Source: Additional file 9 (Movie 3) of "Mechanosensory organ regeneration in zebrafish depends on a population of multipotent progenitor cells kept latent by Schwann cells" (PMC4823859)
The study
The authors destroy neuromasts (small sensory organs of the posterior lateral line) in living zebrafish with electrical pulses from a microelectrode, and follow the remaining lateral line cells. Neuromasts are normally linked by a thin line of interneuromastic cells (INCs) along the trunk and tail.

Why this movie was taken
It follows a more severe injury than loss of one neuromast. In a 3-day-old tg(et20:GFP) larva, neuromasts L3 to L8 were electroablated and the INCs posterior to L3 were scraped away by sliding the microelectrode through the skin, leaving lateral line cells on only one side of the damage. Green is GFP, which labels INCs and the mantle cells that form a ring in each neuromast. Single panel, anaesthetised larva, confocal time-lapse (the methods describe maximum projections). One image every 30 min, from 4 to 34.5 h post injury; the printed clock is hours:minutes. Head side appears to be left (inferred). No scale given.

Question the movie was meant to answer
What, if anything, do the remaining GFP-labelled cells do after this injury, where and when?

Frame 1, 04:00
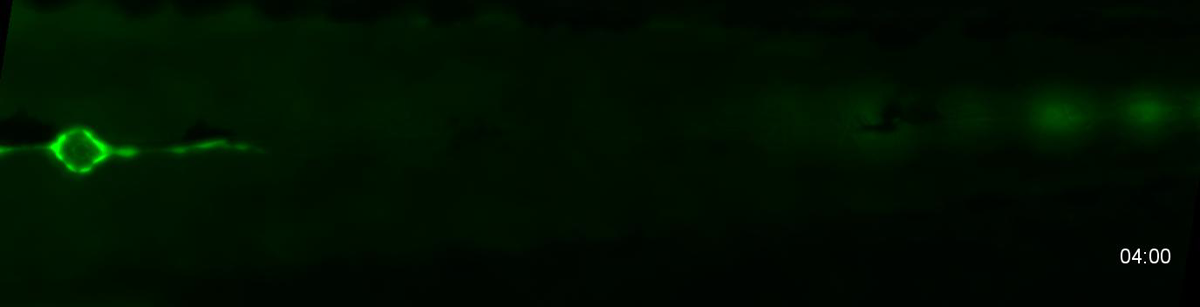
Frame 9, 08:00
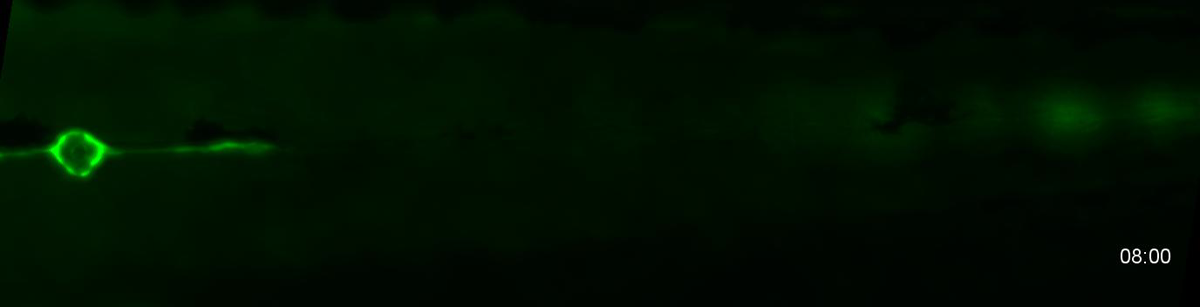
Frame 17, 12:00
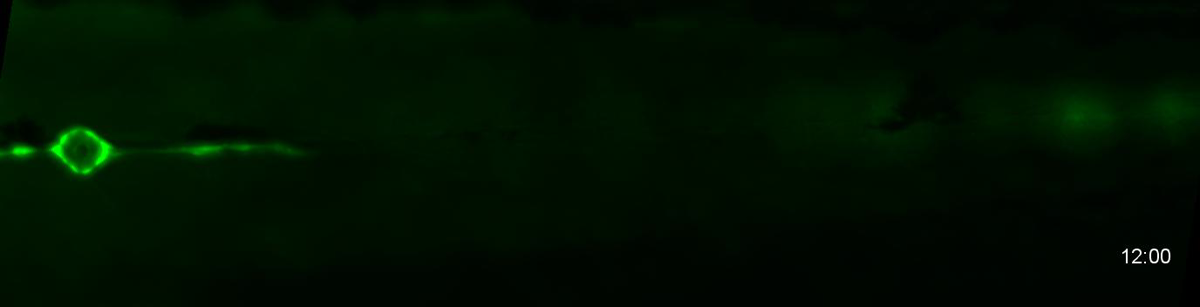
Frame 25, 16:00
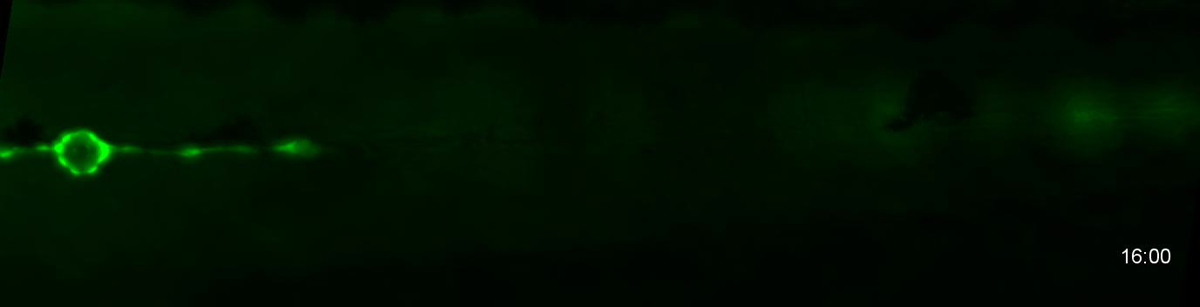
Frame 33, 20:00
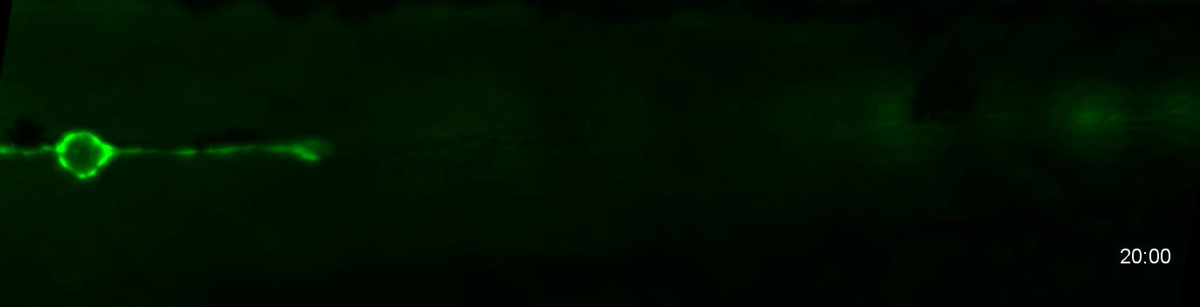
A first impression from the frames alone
Labelled bodies leave the same organ pole one after another, so the mantle may supply the chain. Seen: a thick body against the pole at 04:00 moves off along the strand by 08:00. A short spur is then visible at the ventral side of that pole at about 07:00-11:30. At 12:30 a distinct faint body appears just outside the pole, and it sets off tailward from about 21:00. Inference: the spur may be the second body before it separates, making the pole an exit site for mantle or pole-associated cells. In tail-fin amputation, other work found INCs to be the main source of new neuromasts, so a mantle contribution here would be notable. INCs that were pressed against or hidden over the ring explain it equally well.

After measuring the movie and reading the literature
Cells beside a sense organ move toward damage
After part of one young fish's lateral line was destroyed, two glowing cell bodies beside the surviving organ moved toward the damage one after the other, but nothing in the movie shows that they came out of the organ, and they are more likely connecting cells that already lay beside it.

Two tests that would decide the question cannot be run on this movie: a label confined to mantle cells, and z-sections at the organ's pole. The marker lights up mantle and connecting cells alike, and the images are projections. Where the two bodies came from is therefore inferred.

The movements themselves are real, for two of two described bodies, in one larva. With the organ held fixed, the first body lies 49 px from the ring centre at 4 h, already about 17 px outside the ring edge, and moves to 82 px by 7 h before joining the chain. The second is separate at 12.5 h, stays at 41-53 px for over eight hours, and moves out after 21 h, reaching 80 px at 25 h. The spur before it is a shoulder with a peak of its own in only one frame; it fades at 10-12 h, and its ventral position was not confirmed by measurement.

Neither body was seen to leave the ring. The first was outside from the start. The second moves back toward the pole, loses its separate peak for one frame at 15 h and is separate again half an hour later. A body on the same stretch, probably the same one, later returns from 87 to 54 px and goes out again by 34.5 h. On the head side another body comes up to the ring and merges with it visually. This looks more like connecting cells moving back and forth than one-way export.

Some measurements do not help that reading. The pole did not brighten beyond ordinary fluctuation when the second body vanished at 15 h (0.8 SD), so hiding in the glare is not demonstrated. Pole brightness relative to the rest of the ring fell from 1.553 to 1.517 after the body left, which could be read as a loss, though it was 1.514 before the body was visible. Part of the pole is saturated, so neither result is decisive.

Resident connecting cells are the best reading, at about 75%. The paper reports their tailward migration after this injury (n=20), and its Fig. 4a labels a body on the same stretch as a connecting cell. Its argument against neighbouring organs rests on counts after a milder injury that could miss one or two cells. The nearest outside test, after fin amputation, found converted cells confined to the organ in 29 of 31 larvae and outside it in two. A rare mantle contribution stays open, but it is already known in kind from other animals, by citation, and this movie adds only the timing of two bodies.

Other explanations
(a) A mantle or pole cell delaminates as the spur and becomes body 2: about 15%. For: shoulder first, at the same place; the pole/rest ratio drops after departure. Against: the shoulder fades for about two hours before body 2 appears; pole/rest rises rather than falls as body 2 becomes visible (1.514 at 10:00-12:00, 1.530 at 13:00-14:30; weak, part-saturated); 29/31 in the fin-cut test. It cannot be tested for body 1.
(b) An INC passes from the head side along or under the organ and emerges tailward: about 5%. For: a head-side body reaches the ring at 15:30. Against: body 2 was already outside at 12:30, so that body is not its source; an earlier unseen one is not excluded.
(c) No separate body 2: brightness redistribution or a process of one elongated cell: about 5%. For: weak signal and one-frame loss at 15:00. Against: steady box signal of roughly 10,000-15,000 at 12:30-21:00 and a continuous outward track after 21:00. Drift is excluded for the main moves by registration.

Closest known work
PMC9285731 (opened): nearest test. Same stage (3 dpf) zebrafish, fin amputation, whole distal neuromast photoconverted; 29/31 kept label inside, 2/31 had a few converted cells among nearby INCs. Differs in injury and in converting all neuromast cells, so it does not isolate mantle cells. Left as new here: only the timing of two pole-adjacent bodies in one larva.
PMC4823859 (source, opened): same movie; assigns the cells to INCs without a cell-specific test at the pole.
PMC5903862 (passages opened): INCs may contribute to mantle regeneration; cites Dufourcq 2006 for mantle cells forming a primordium after tail-fin amputation.
PMC5617629 (passages opened): medaka mantle cells are stem cells able to rebuild an organ's neural lineage.
PMC12190914 (passages opened): cites Gross et al. 2022 for mantle delamination and migration in medaka; that paper was not opened.
Axolotl mantle detachment: seen only through the source's citation.

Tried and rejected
Threshold registration locked onto one side of the ring and a second attempt errored; template fitting worked. The claim that the pole brightens when body 2 merges at 15:00 was tested and withdrawn (0.8 SD). Pole/rest ratio as a test for a lost mantle cell is inconclusive: changes of 0.02-0.04 against a step SD of 0.03, with part saturation. The 07:00 spur as a separate cell is not supported.

